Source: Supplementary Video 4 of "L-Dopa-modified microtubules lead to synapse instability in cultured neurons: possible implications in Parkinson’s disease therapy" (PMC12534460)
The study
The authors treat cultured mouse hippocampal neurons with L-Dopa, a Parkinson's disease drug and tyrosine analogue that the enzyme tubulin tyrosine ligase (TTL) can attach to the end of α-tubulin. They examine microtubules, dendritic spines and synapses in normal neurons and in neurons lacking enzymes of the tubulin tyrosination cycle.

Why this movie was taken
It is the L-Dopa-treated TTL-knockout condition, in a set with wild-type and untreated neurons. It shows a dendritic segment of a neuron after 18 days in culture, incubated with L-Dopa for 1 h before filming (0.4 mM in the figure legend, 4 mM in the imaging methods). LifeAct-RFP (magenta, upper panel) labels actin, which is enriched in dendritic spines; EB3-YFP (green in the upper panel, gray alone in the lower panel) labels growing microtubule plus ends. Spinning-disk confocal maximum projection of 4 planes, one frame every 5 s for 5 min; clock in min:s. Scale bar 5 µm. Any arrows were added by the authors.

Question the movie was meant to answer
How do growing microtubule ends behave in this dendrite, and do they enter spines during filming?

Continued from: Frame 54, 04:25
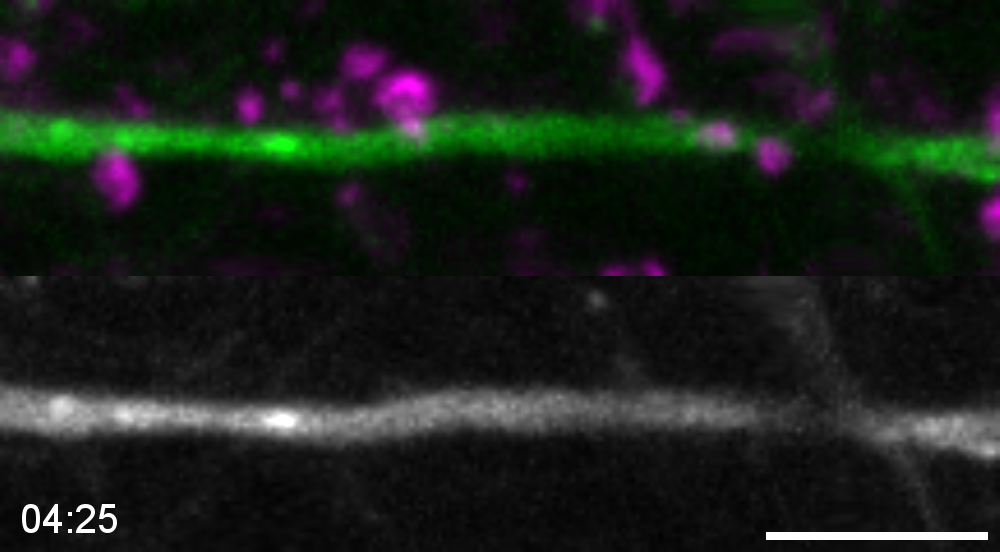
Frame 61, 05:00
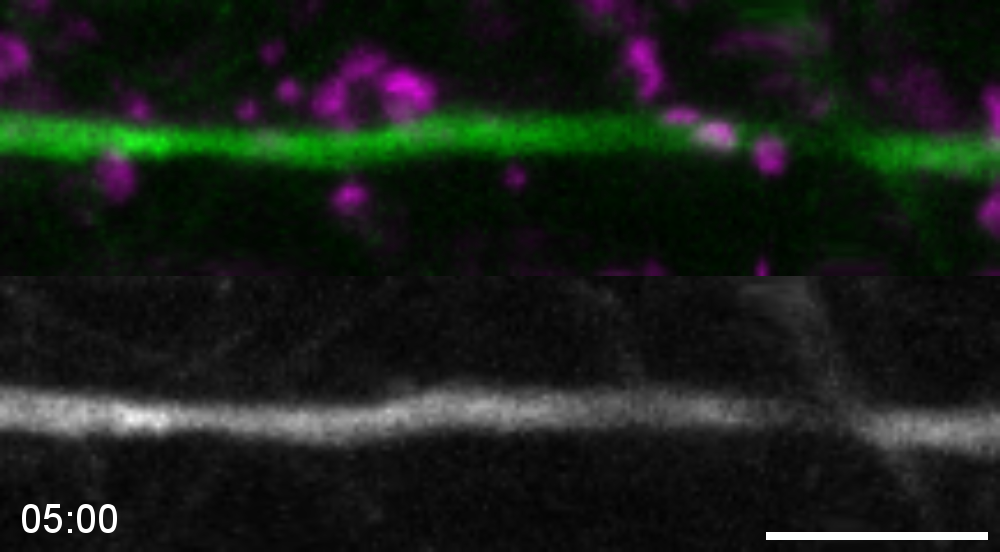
The long-running plus end speeds up again and grows past the spine cluster without visible entry. Its EB3 comet advances about 1.5 µm by 04:30 (0.3 µm/s), so the earlier slowing was temporary. At 04:35 it is a dim streak along the upper shaft edge, and at 04:40 and 04:45 it slows beside the base of the largest head. It is then about 1 µm farther on at 04:50 and fades by 05:00. If this is one microtubule, it has grown nearly 10 µm since 04:00; a second end taking over at the cluster is possible. Another comet, at the upper edge farther along, advances about 1.3 µm between 04:40 and 04:45 (0.25 µm/s) toward the actin puncta there and is lost without entry.

Behind them, a plus end probably advances from about 04:35 to the base of the spine below the shaft by 04:50, at roughly 0.1 µm/s, and EB3 then lingers there until 05:00, suggesting stalled growth or overlapping ends. Nothing enters. That spine loses LifeAct again, in step with some other heads at 04:30, so focus may contribute. A smaller spine brightens after the long-running comet passes its level, but one coincidence cannot show a link.

Over the movie, plus ends grow readily without TTL and with L-Dopa, but spine entry is rare and brief; a drug effect can be judged only against untreated neurons.

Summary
Microtubules in this dendrite grow from plus ends that carry EB3 while they elongate, beside spines built mainly from actin. Comets ran along the shaft throughout at about 0.1–0.3 µm/s. Nearly all that can be followed shared one heading; the clearest exception ran the opposite way beyond the crossing neurite at 03:20–03:30. Comets often dimmed or vanished, consistent with cap loss, though focus changes can look the same. One probably covered nearly 10 µm from 04:00 to 04:50, slowing and recovering on the way.

A few ends left the shaft, chiefly at one spine cluster. An EB3 streak lay there at 00:00. A probable visit followed: EB3 bulged from the shaft edge at 00:20, stood outside it at 00:25, overlapped strong actin from 00:35 and was gone by 01:00. In the best-tracked visit, a comet ran along the shaft from 01:10, turned out at 01:45, reached an outer head's base at 02:00 and faintly overlapped that head by 02:10. EB3 then fell back, rebrightened at 02:20 and moved outward again at 02:25, perhaps after rescue or a second arrival, and had all but gone by 02:30. Later comets passed this cluster and other spines without visible entry, while spine actin kept remodelling.

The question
The movie answers this partly. Plus ends grow readily in the shaft, and most pass spines. At least one very probably entered a spine during filming: 01:45 and 01:50 show it leaving the shaft, 02:00 shows it at the head's base, and 02:05–02:10 suggest head entry. The 00:20–00:55 event is a probable earlier visit that overlapped denser actin. Entry was rare, brief and confined to one cluster; in untreated rat neurons under 4% of spines were invaded in 10 min (PMC9337816). Overlap in the projection, focus changes and 5 s sampling prevent proof of head penetration or an exact count. The companion untreated TTL-knockout movie also shows EB3 leaving the shaft to the edge of a spine, marked by the authors at 01:25–01:45, so entry is not unique to the drug. One dendrite per condition cannot show what L-Dopa or loss of TTL changed.

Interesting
First, EB3 left the shaft at the same site beside the cluster, with a streak at 00:00 and exits at 00:20–00:25 and 01:45–01:50, each exit preceded by a bulge at the same edge. This could be a preferred route, set by a retained microtubule or local actin. Confidence is moderate to high that the site recurs, low for the cause. Longer, faster imaging with a microtubule lattice label, combined with mild actin disruption, would test it.

Second, growth in this segment was strongly biased to one heading, whereas comets ran about equally both ways in the untreated TTL-knockout and wild-type movies. In other dendrites, dynamic microtubules are mostly plus-end-out and bundles can be locally enriched for one orientation (PMC5746200), so this may be one such bundle rather than a drug effect. Confidence is high for the bias here, low for the cause. Scoring heading relative to the soma across many dendrites would test it.

Third, the cluster's actin changed from a merged mass to distinct heads around a gap by 05:00, and the lower spine lost, recovered and lost LifeAct without visible EB3 inside. Its recovery from 04:00 came just after a plus end touched its base at 03:55, so contact might matter even without entry, but one coincidence is weak evidence. Confidence is moderate that remodelling needs no microtubule inside, as focus and bleaching contribute. Volumetric imaging with a membrane marker, comparing touched, visited and untouched spines, would test it.

